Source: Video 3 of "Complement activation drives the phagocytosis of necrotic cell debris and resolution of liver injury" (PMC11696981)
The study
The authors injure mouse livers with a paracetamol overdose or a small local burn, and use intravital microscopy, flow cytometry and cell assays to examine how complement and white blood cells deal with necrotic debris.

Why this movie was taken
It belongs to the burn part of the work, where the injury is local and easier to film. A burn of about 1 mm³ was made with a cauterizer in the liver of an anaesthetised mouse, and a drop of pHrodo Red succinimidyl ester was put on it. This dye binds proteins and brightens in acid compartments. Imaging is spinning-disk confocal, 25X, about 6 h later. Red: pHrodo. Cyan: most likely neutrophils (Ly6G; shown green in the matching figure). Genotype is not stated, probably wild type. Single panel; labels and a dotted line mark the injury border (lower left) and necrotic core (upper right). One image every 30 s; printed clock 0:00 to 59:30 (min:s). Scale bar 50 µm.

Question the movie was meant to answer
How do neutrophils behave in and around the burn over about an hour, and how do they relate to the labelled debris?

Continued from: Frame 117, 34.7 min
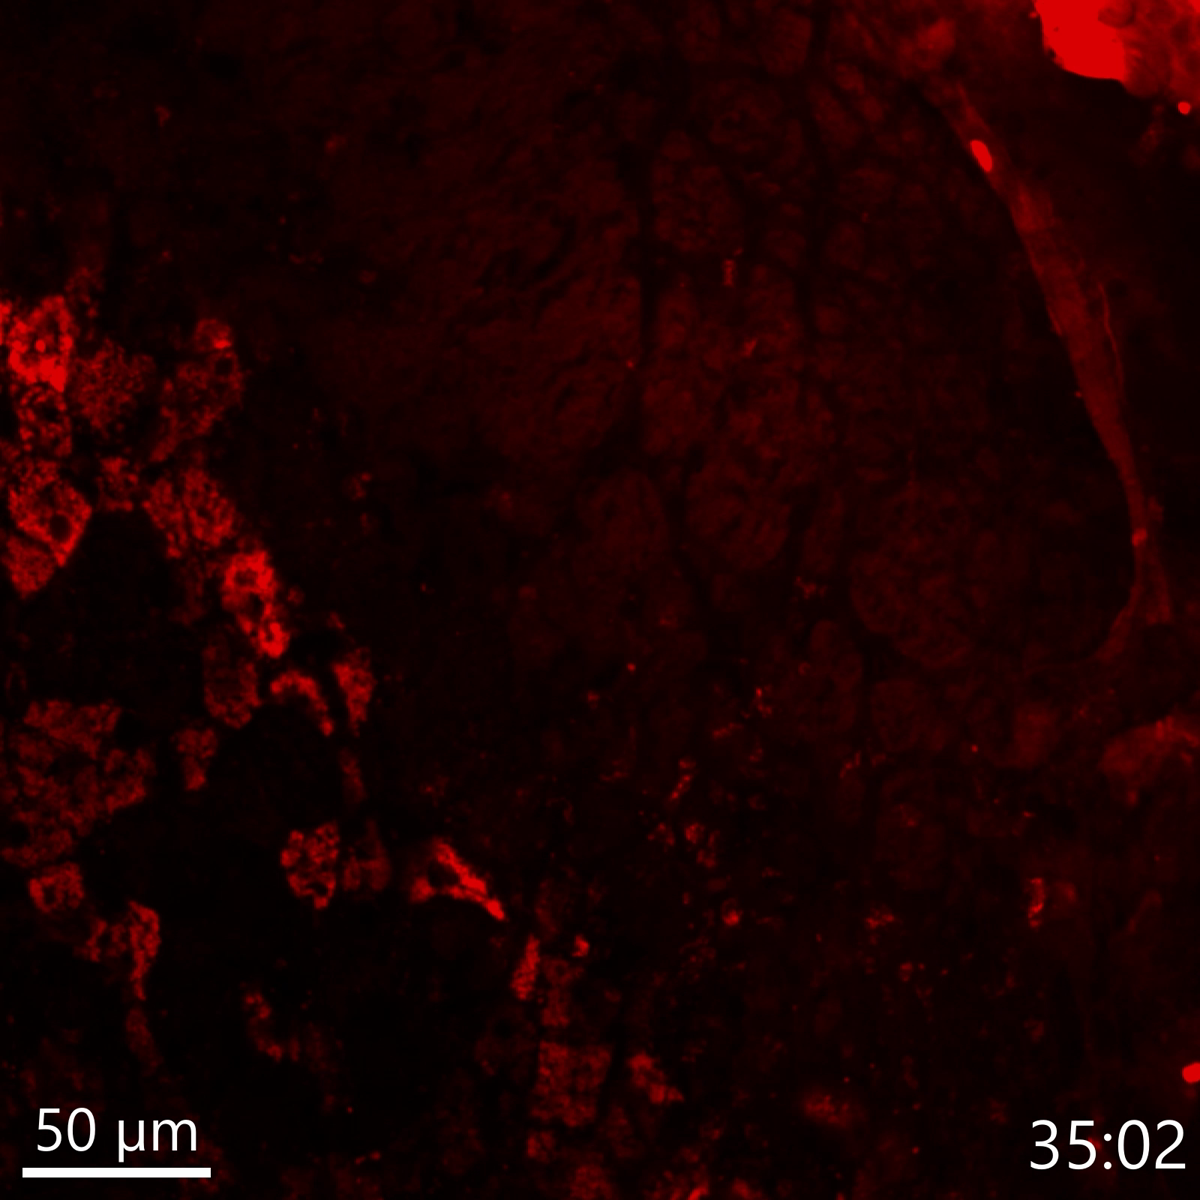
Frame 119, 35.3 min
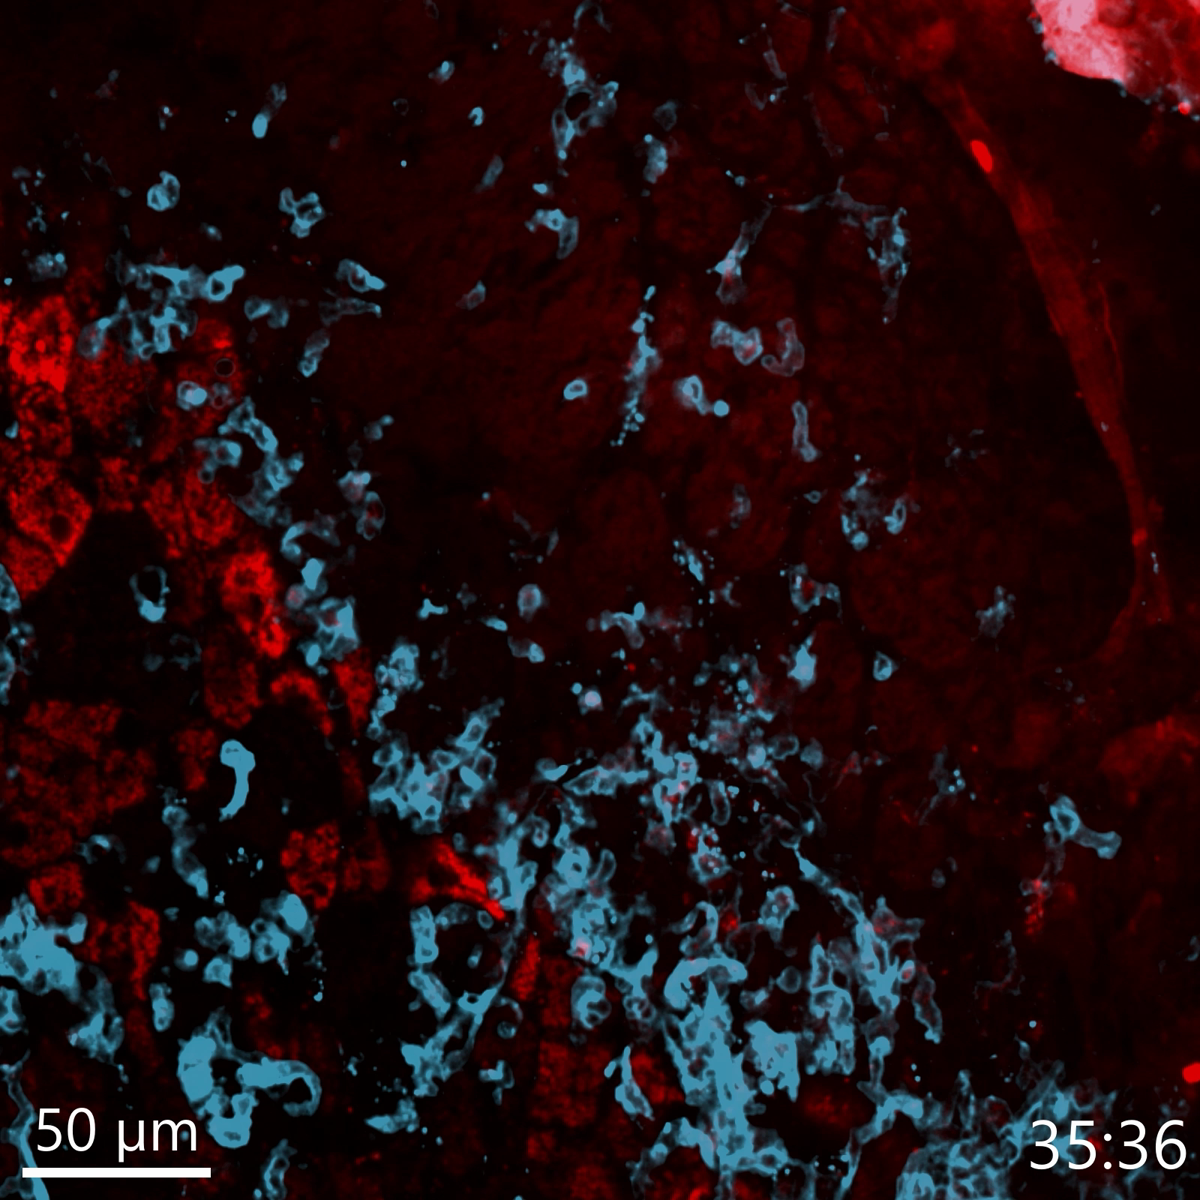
The neutrophils did not flood in during these 17 s: their Ly6G signal is being displayed again, while the pHrodo pattern barely changes. Compared with the last view about 12 minutes ago, however, they have become more numerous. Ly6G now covers about 27% of the outer 60 µm of the burn instead of 22%, and about 17% of the living tissue instead of 12%, while the band beyond thins slightly. So recruitment went on unseen, and it favoured the border and living side rather than the core.

The returning outlines test the earlier uptake inferences. The pHrodo patch that stopped beside the border hepatocytes lies inside a tight Ly6G-positive group, which supports carriage by a neutrophil that arrested among its neighbours. Just over half of the small spots in the outer burn fall within Ly6G outlines, where crowding alone predicts about a third, and farther in the excess is clearer. That supports acidified debris in some neutrophils, but many spots lie outside. The elongated patch deeper in the burn meets only faint Ly6G wisps beside a well-defined neutrophil, so its carrier stays uncertain.

A bright border cell keeps its signal despite neutrophils pressed against it, again showing that contact alone need not cause lysosomal loss. The beaded deeper column persists along its dark seam, still consistent with a dead sinusoid.

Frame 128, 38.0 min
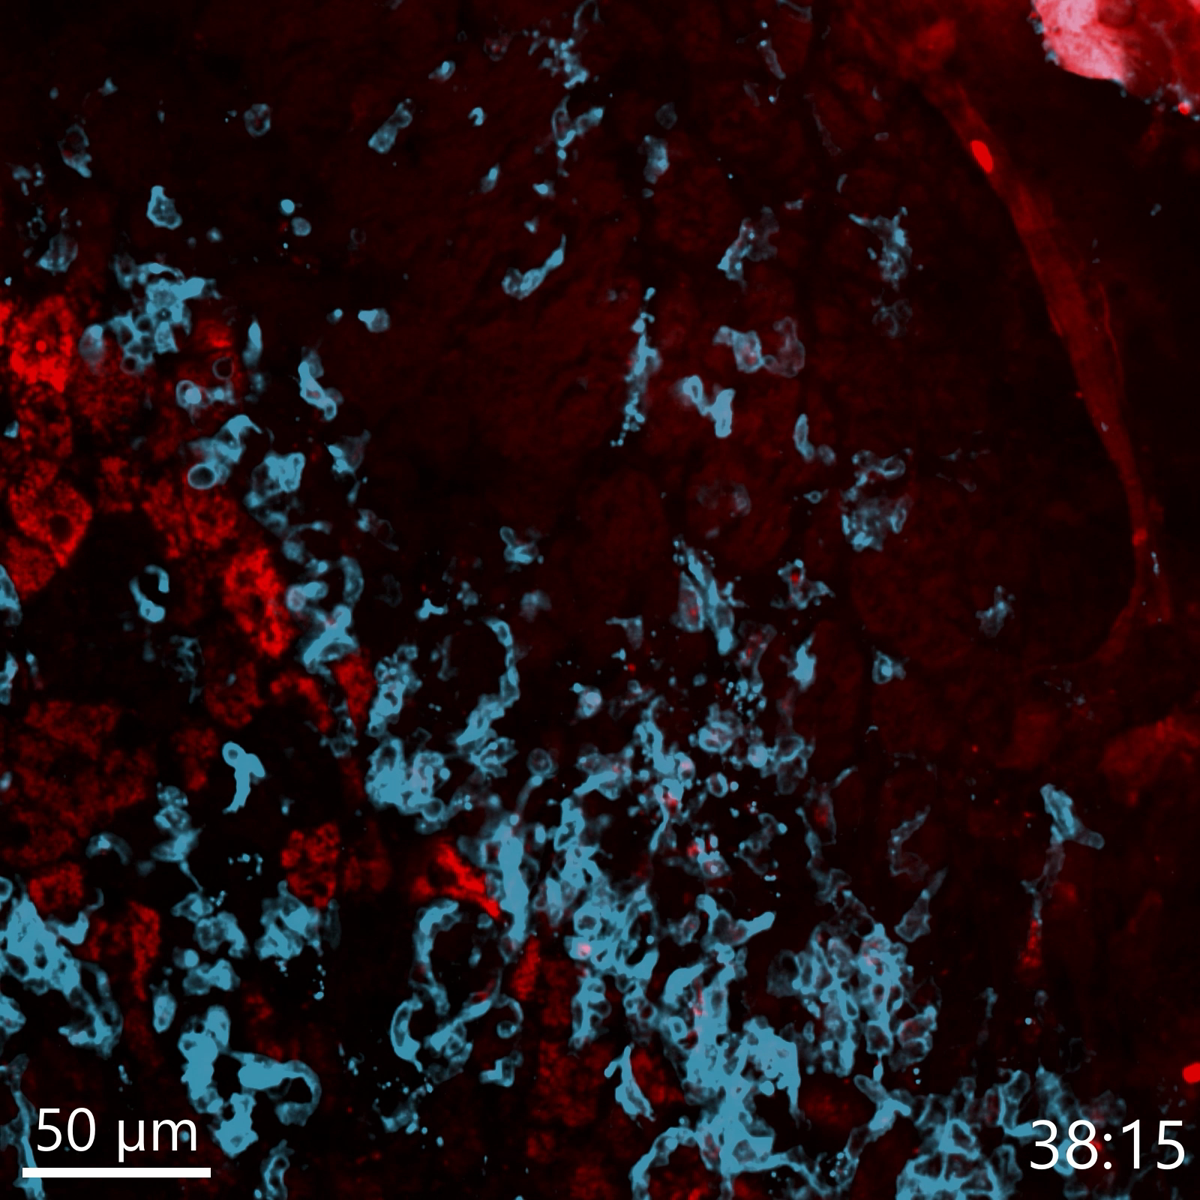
The neutrophils keep exchanging places within a stable swarm and probably carry more debris into it. The pHrodo spot that sat in a gap within the second swarm's territory drifts slowly for about a minute, then runs into the dense Ly6G-positive mass away from the core. It covers roughly 20 µm if it is the same spot throughout, a fast but plausible crawling pace. That favours a phagocyte carrier over debris fixed in a gap.

Traffic runs both ways: a curved chain, probably one or two elongated neutrophils, extends coreward from the border-side group, while a deeper cell stretches and moves about 10 µm back toward the border. Looser Ly6G-positive columns at the swarm's far side merge into a mesh as the bridging strand thins, suggesting redistribution more than net growth.

The deeper elongated patch shifts nearly 10 µm and now meets a thin Ly6G strand, making neutrophil transport or tugging likelier. The arrested patch, bright border cells and deeper column hold steady.

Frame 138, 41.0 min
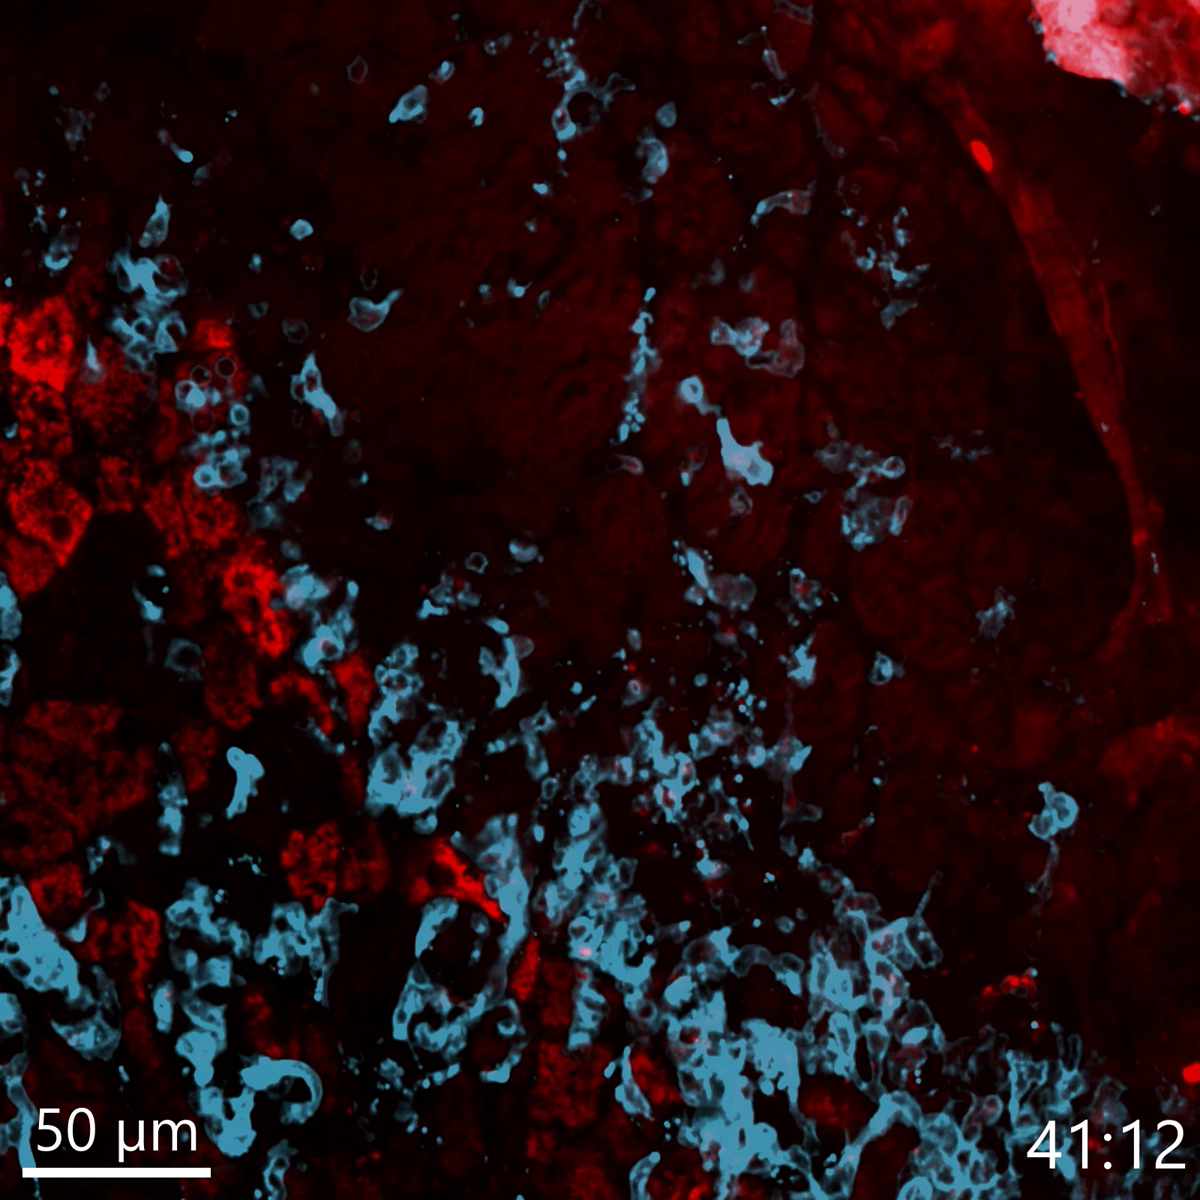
The swarming neutrophils are still rearranging locally, but the deeper pHrodo patch now parts from its supposed carrier. The patch turns and shifts about 12 µm toward the border side, while the neutrophil beside it stays put, rounds up and keeps its thin Ly6G-positive tail. No clear Ly6G outline follows the patch, so neutrophil transport, inferred at 38 minutes, is now weaker; a Ly6G-negative phagocyte or tugged debris fits as well.

Uptake looks more convincing elsewhere: near the border, a rounded neutrophil outline encloses pHrodo in several successive views, then shrinks, probably leaving the imaging plane.

The curved coreward chain breaks from the border-side group and shortens, as expected of a crawling cell retracting its rear. Deeper in, a neutrophil advances roughly 15 µm along the burn, its broad front drawing out a thin rear, while the column nearby stays fixed. The swarm's coreward edge thins into more separate beads, possibly membrane left behind. Border cells keep their signal.

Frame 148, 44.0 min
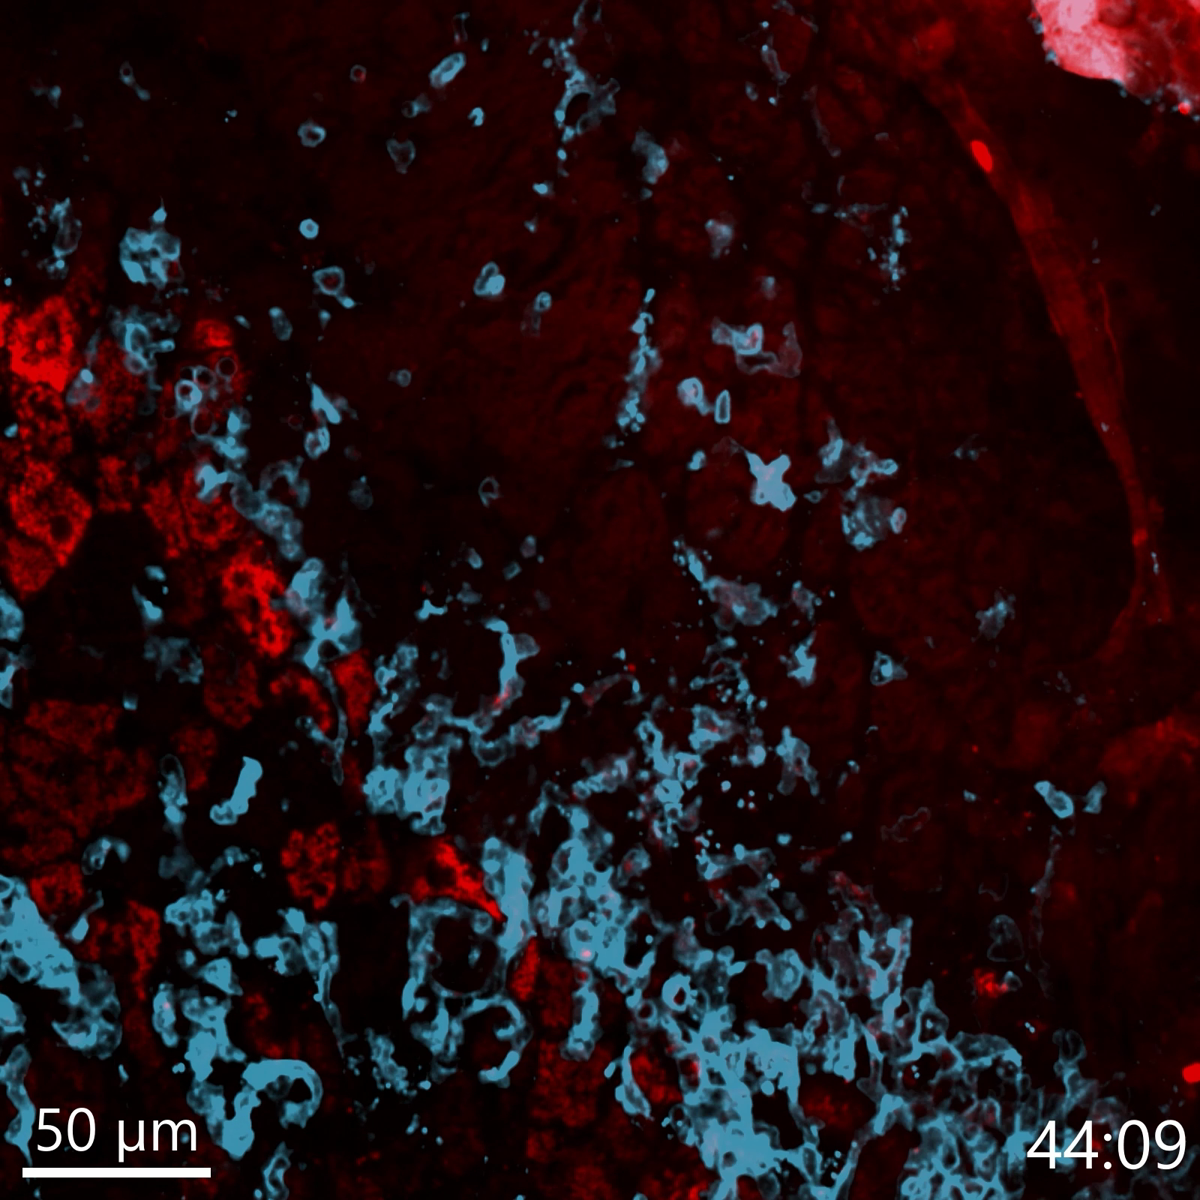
The neutrophils inside the burn are redistributing into strands rather than adding to one swarm. Over about two minutes, separate cells near the border stretch and meet in a curved chain roughly 30 µm long, while the larger swarm's coreward edge opens into a looser mesh. Neutrophils following one another along shared matrix tracks, or toward a local attractant, could produce this.

One of them elongates until its coreward end meets a small pHrodo spot that hardly moves, so here the cell reaches fixed debris rather than carrying it. Nearby, pHrodo signal beside a crescent-shaped neutrophil shifts a few micrometres toward the border with the adjoining Ly6G outlines, which better suits carriage.

The deeper neutrophil that was advancing slows, loses its thin rear and spreads four blunt projections, probably searching without one dominant front. The deeper pHrodo patch contracts into a compact body with a speck of Ly6G at its edge, so its carrier remains unresolved. Border cells keep their signal.

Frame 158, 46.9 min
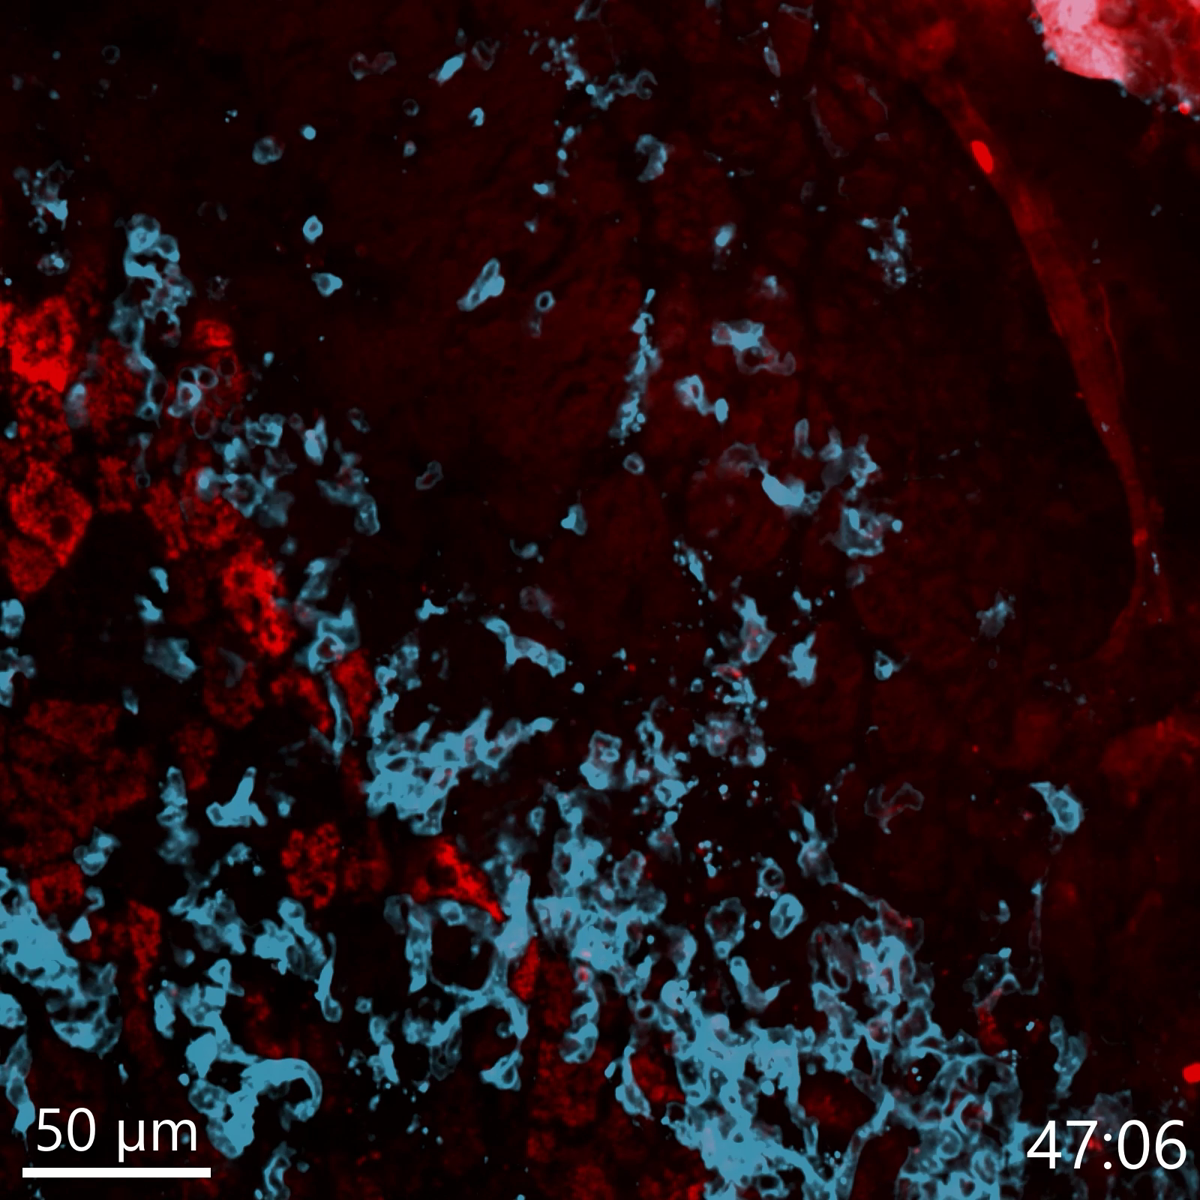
The strand that neutrophils formed near the border was short-lived: it is now drawn back into a compact border-side cluster. The crescent-shaped neutrophil parts into two pieces, so it was probably two cells. Its coreward part stays behind as a separate cell about 20 µm long, while the border-side part merges with the cluster. The pHrodo spot at that end goes with it, covering roughly 10 µm in about 1.5 minutes before blending into the Ly6G-positive mass, which strengthens the case for carriage. Local attraction between neutrophils probably outweighs any pull toward the core.

Farther coreward, a small pHrodo body appears among Ly6G outlines midway through and persists, suggesting acidifying cargo or a cell entering focus. The fixed spot reached earlier stays put, so contact there brought no visible removal.

The deeper neutrophil withdraws its blunt projections and becomes elongated, as if repolarising, but gains only a few micrometres. The deeper pHrodo patch slips toward the border, then dims and stretches beside Ly6G wisps, its carrier still unclear. Border cells and the deeper column hold steady.

